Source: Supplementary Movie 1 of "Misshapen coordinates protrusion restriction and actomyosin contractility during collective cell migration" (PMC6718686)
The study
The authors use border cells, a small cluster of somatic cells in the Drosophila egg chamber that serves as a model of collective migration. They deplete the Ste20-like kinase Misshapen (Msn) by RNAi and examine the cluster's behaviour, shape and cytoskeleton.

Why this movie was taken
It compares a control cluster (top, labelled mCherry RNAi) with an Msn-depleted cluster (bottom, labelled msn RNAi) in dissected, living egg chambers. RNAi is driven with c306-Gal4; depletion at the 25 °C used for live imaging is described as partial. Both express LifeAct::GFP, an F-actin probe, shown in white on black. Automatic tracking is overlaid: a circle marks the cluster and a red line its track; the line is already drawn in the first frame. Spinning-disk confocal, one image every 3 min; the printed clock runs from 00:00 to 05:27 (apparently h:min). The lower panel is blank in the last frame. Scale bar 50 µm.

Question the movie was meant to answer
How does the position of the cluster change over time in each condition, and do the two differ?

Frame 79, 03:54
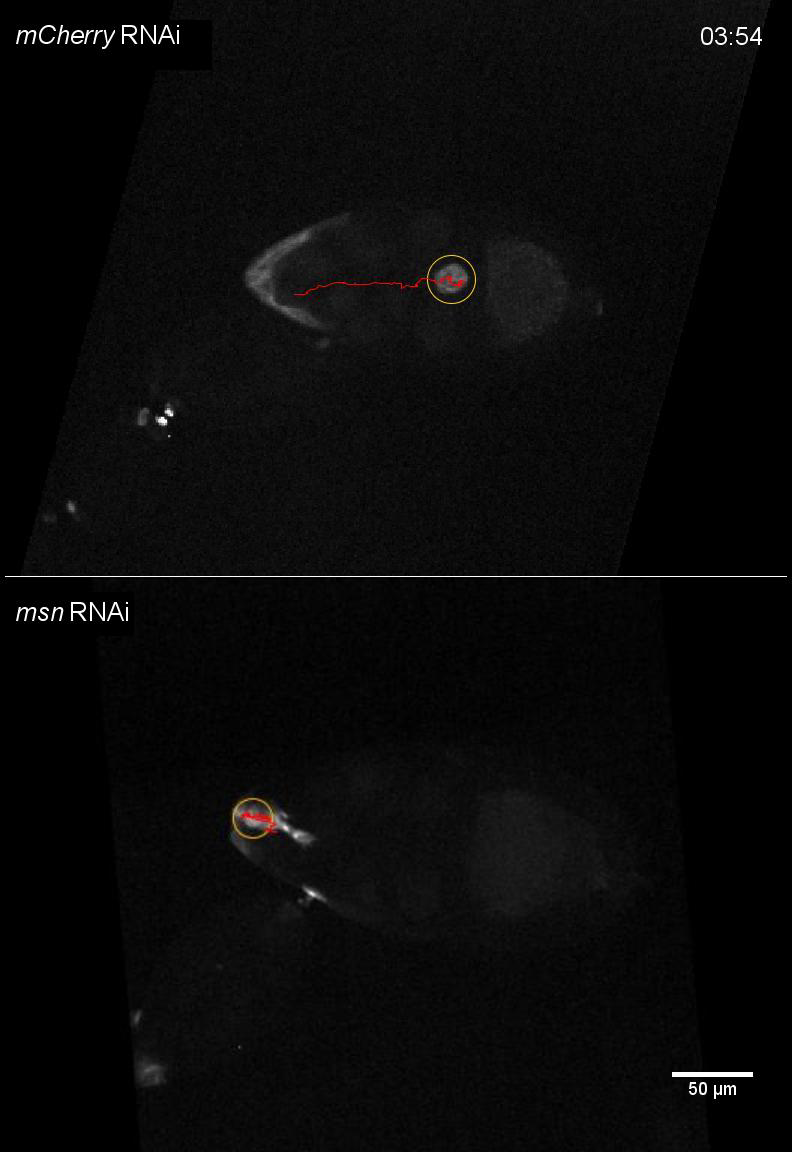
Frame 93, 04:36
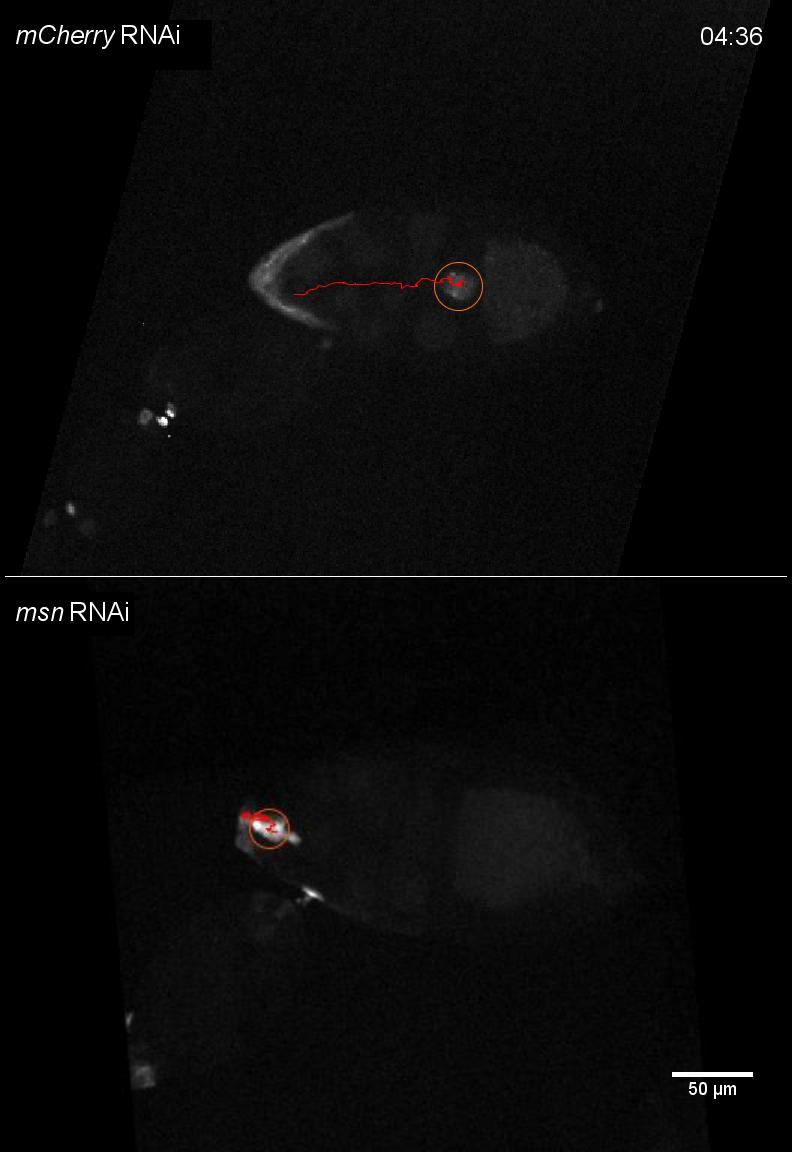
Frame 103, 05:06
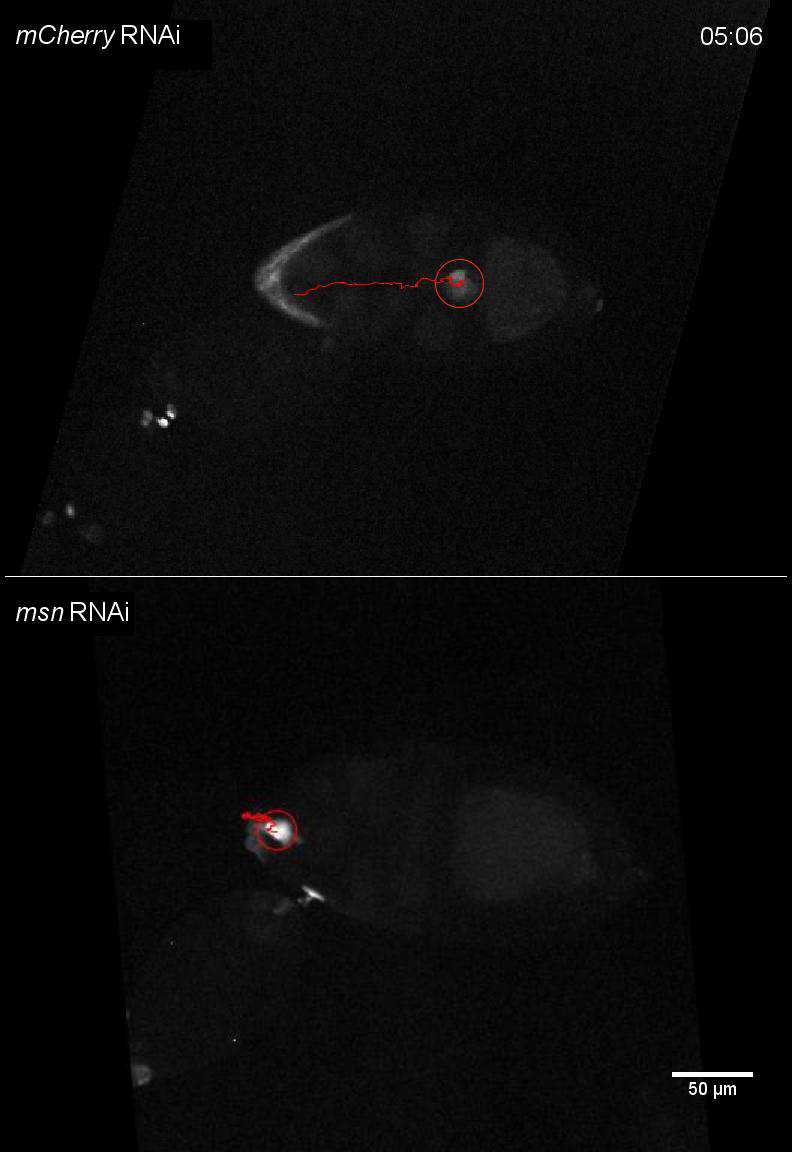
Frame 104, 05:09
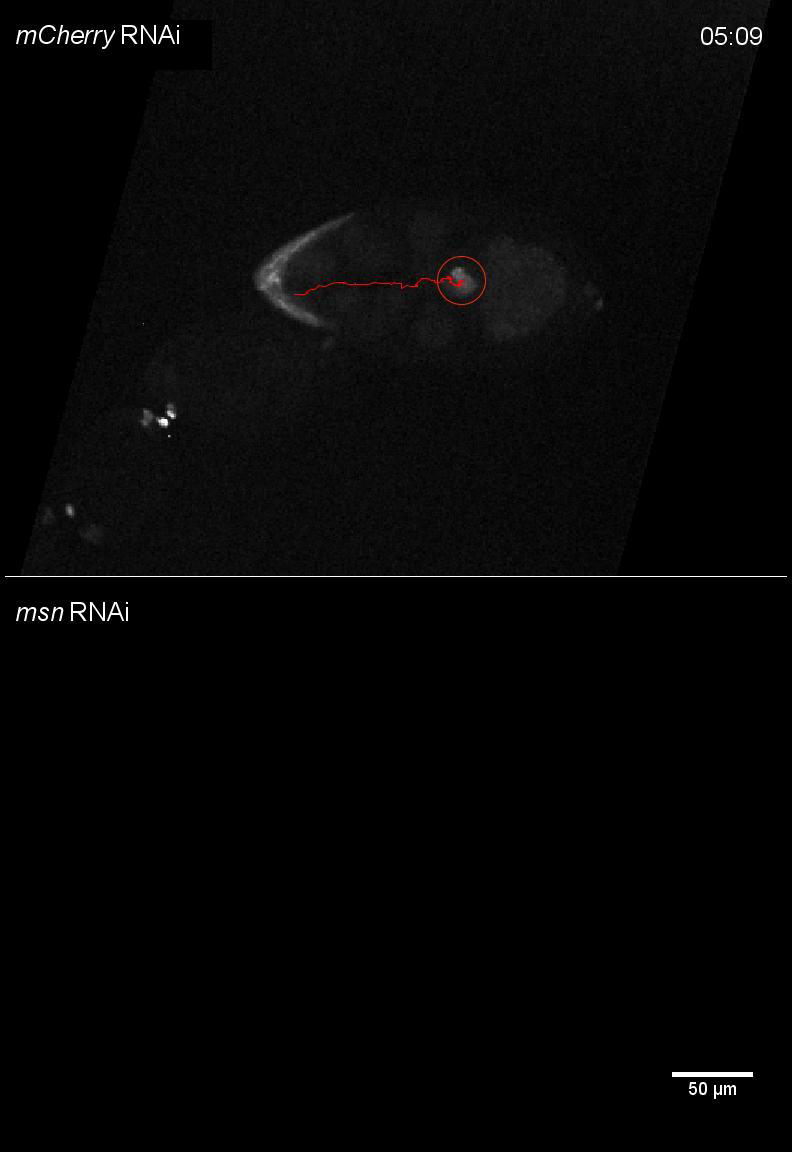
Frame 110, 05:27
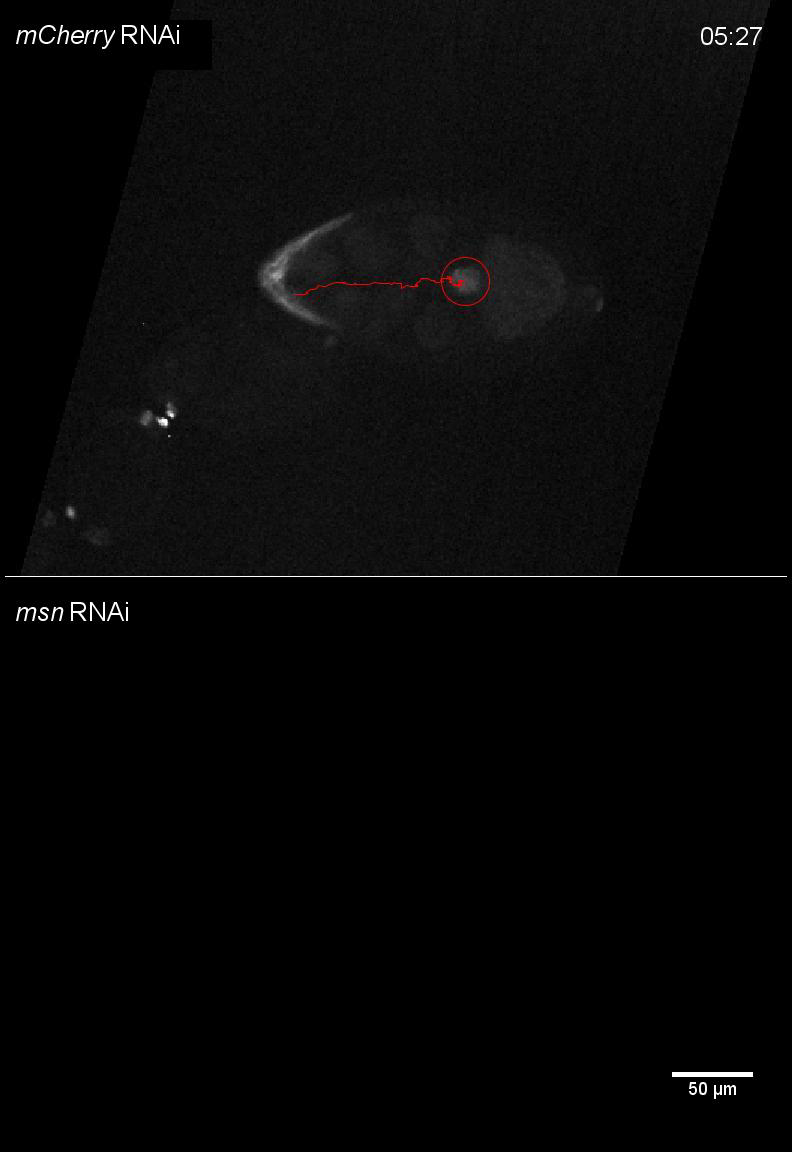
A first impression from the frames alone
The anterior pole is drawn in and becomes blunt and ragged as the process shortens, while the lateral epithelium stays put. Seen: from about 03:42 the smooth rounded pole becomes a flat, then irregular cap behind the bright body, and the thin LifeAct line along the lower flank weakens near the pole. The bright mark farther along that flank hardly moves, so this is a local deformation rather than drift of the whole chamber. Inference: a cluster still attached behind and contracting ahead could pull the pole inward, which would be indirect evidence of a tether. Against this, the control pole also moves inward late without a cluster attached, although it keeps a smooth pointed shape. Loss of tissue health is another explanation.

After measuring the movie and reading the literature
Egg chamber's front end moves inward late
In one Misshapen-depleted fly egg chamber the front end moves inward and becomes ragged, but the oocyte and a nurse-cell nucleus shift at about the same time, so the movie cannot show that a stuck cell cluster is pulling the wall in; a tilting or failing cultured chamber is somewhat more likely.

The tests that would decide the cause (cutting the tether, a z-stack, a viability marker) cannot be run on this movie. What can be said rests on one Msn-depleted chamber and one control.

In that chamber the front end does change late. The outer edge of the pole rests near 222-224 px until about frame 67 and lies about 14 px (9 µm) further in by frame 97, losing its smooth curve for a flat, then ragged cap. The bright flank mark stays within 2.5 px, so the stage has not drifted.

The timing is mixed. A broken-stick fit starts the movement at frame 65, 03:12, about an hour before the process tip retracts. But pole-to-tip length falls from about frames 73-77, so the lead over shortening in that sense is only 25-35 min, and most of the pole's movement overlaps it. Timing alone does not exclude pulling.

Locality is the weaker part of the first reading. The oocyte's two edges break at frames 67 and 69 and move 14-22 µm toward the anterior, and one nurse-cell nucleus shifts. The fixed mark lies where the younger chamber touches and may not be lateral wall. The flank line lost most of its brightness before frame 75. Against a whole-chamber cause, the posterior outline hardly moves, a dorsal nucleus stays put, part of the oocyte's advance is normal growth, and frame-to-frame changes of pole and oocyte correlate only -0.22.

I favour tilt or decline of the cultured chamber at about 50%; chambers of stage 9 and younger are reported to last 4-5 h, and the control pole also moves in about 5 µm with its cluster far away, although smooth. Pulling stands at about 30%.

Pulling has better support elsewhere. The broad collapse recurs in 0 of 3 other Msn-depleted chambers, but a narrow notch at the tether foot is seen in 2 of 3 (Movies 2 and 5). In Movie 6 the pole shifts about 6 µm outward around the time its tether parts; drift was not removed, so this is neither shown as recoil nor excluded.

The paper reports that these clusters stay attached, and Fig. 2d shows the notch without remark. I found no description of wall deformation in the parts of the paper, supplements and literature that I opened; six main figures remain unopened. Cutting the tether in chambers like Movie 2, with a wall marker and z-stacks, would be the test.

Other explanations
1. An attached cluster pulls the pole inward (about 30%, raised on review). For: cluster in contact with the cap; pole and body move together; overlap with shortening of pole-to-tip length; notch at the tether foot in 2 of 3 other chambers; outward pole shift around tether breakage in Movie 6, not drift-corrected. Against: fitted pole onset is 25-35 min before that shortening and about an hour before tip retraction (no confidence interval); the cap flattens broadly instead of notching; oocyte edges shift at the same onset. Untested: recoil on cutting, tension.
2. Msn loss in the anterior follicle cells weakens the wall (about 12%). For: c306-Gal4 is not limited to border cells (established knowledge); Msn is needed for follicle-cell planar order and egg elongation (PMC3291507). Against: no such collapse in 3 of 3 other Msn-depleted chambers.
3. Normal late movement of the anterior end (about 8%). For: control pole moves in about 5 µm. Against: it stays smooth, n = 1.
4. Stage drift or spliced frames: rejected.

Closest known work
Nearest opened: PMC6718686 (source; by keyword): same movies, same persistent attachment. Left as new, if real: that the anterior wall deforms where the cluster stays attached.
PMC9519887 (by keyword): live imaging of border-cell delamination; mentions stretched cells that link clusters, removed before analysis; no wall deformation in the passages read.
PMC3291507: Msn needed for egg-chamber elongation and basal actin order at earlier stages; not a late collapse.
PMC8495938: c306 and slbo RNAi with clusters failing to delaminate; fixed tissue; no wall pulling in the passages read.
PMC11708215: limited survival of cultured chambers; does not describe this shape.
PMC8547955, PMC10811798 (search results only, not opened): border-cell and nurse-cell mechanics. Cobreros-Reguera 2010 (cited in the peer review file): not read.

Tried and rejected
Stage drift and repeated frames: not the cause. Convex-hull dent depth: failed on Movie 2 (false depths up to 349 px); in Movie 5 it rose from about 3 to 8 px at the tether row; in Movie 6 it rose to 9-11 px after frame 37, but mostly at rows 196-206, away from the tether. Local three-point dent: usable in Movie 5, unreliable in Movie 6 and late Movie 2, where the tether row jumps. First process-tip measure: failed before frame 77 because the overlay split the object; replaced by a green-channel profile. Lower-contour measure invalid. First version of this report said Movie 6 shows no clear recoil; withdrawn, because the pole does shift outward around the break and drift was not removed. It also compared pole onset only with tip retraction; now corrected with pole-to-tip length. Trend correlation pole/oocyte -0.94, frame-to-frame -0.22.

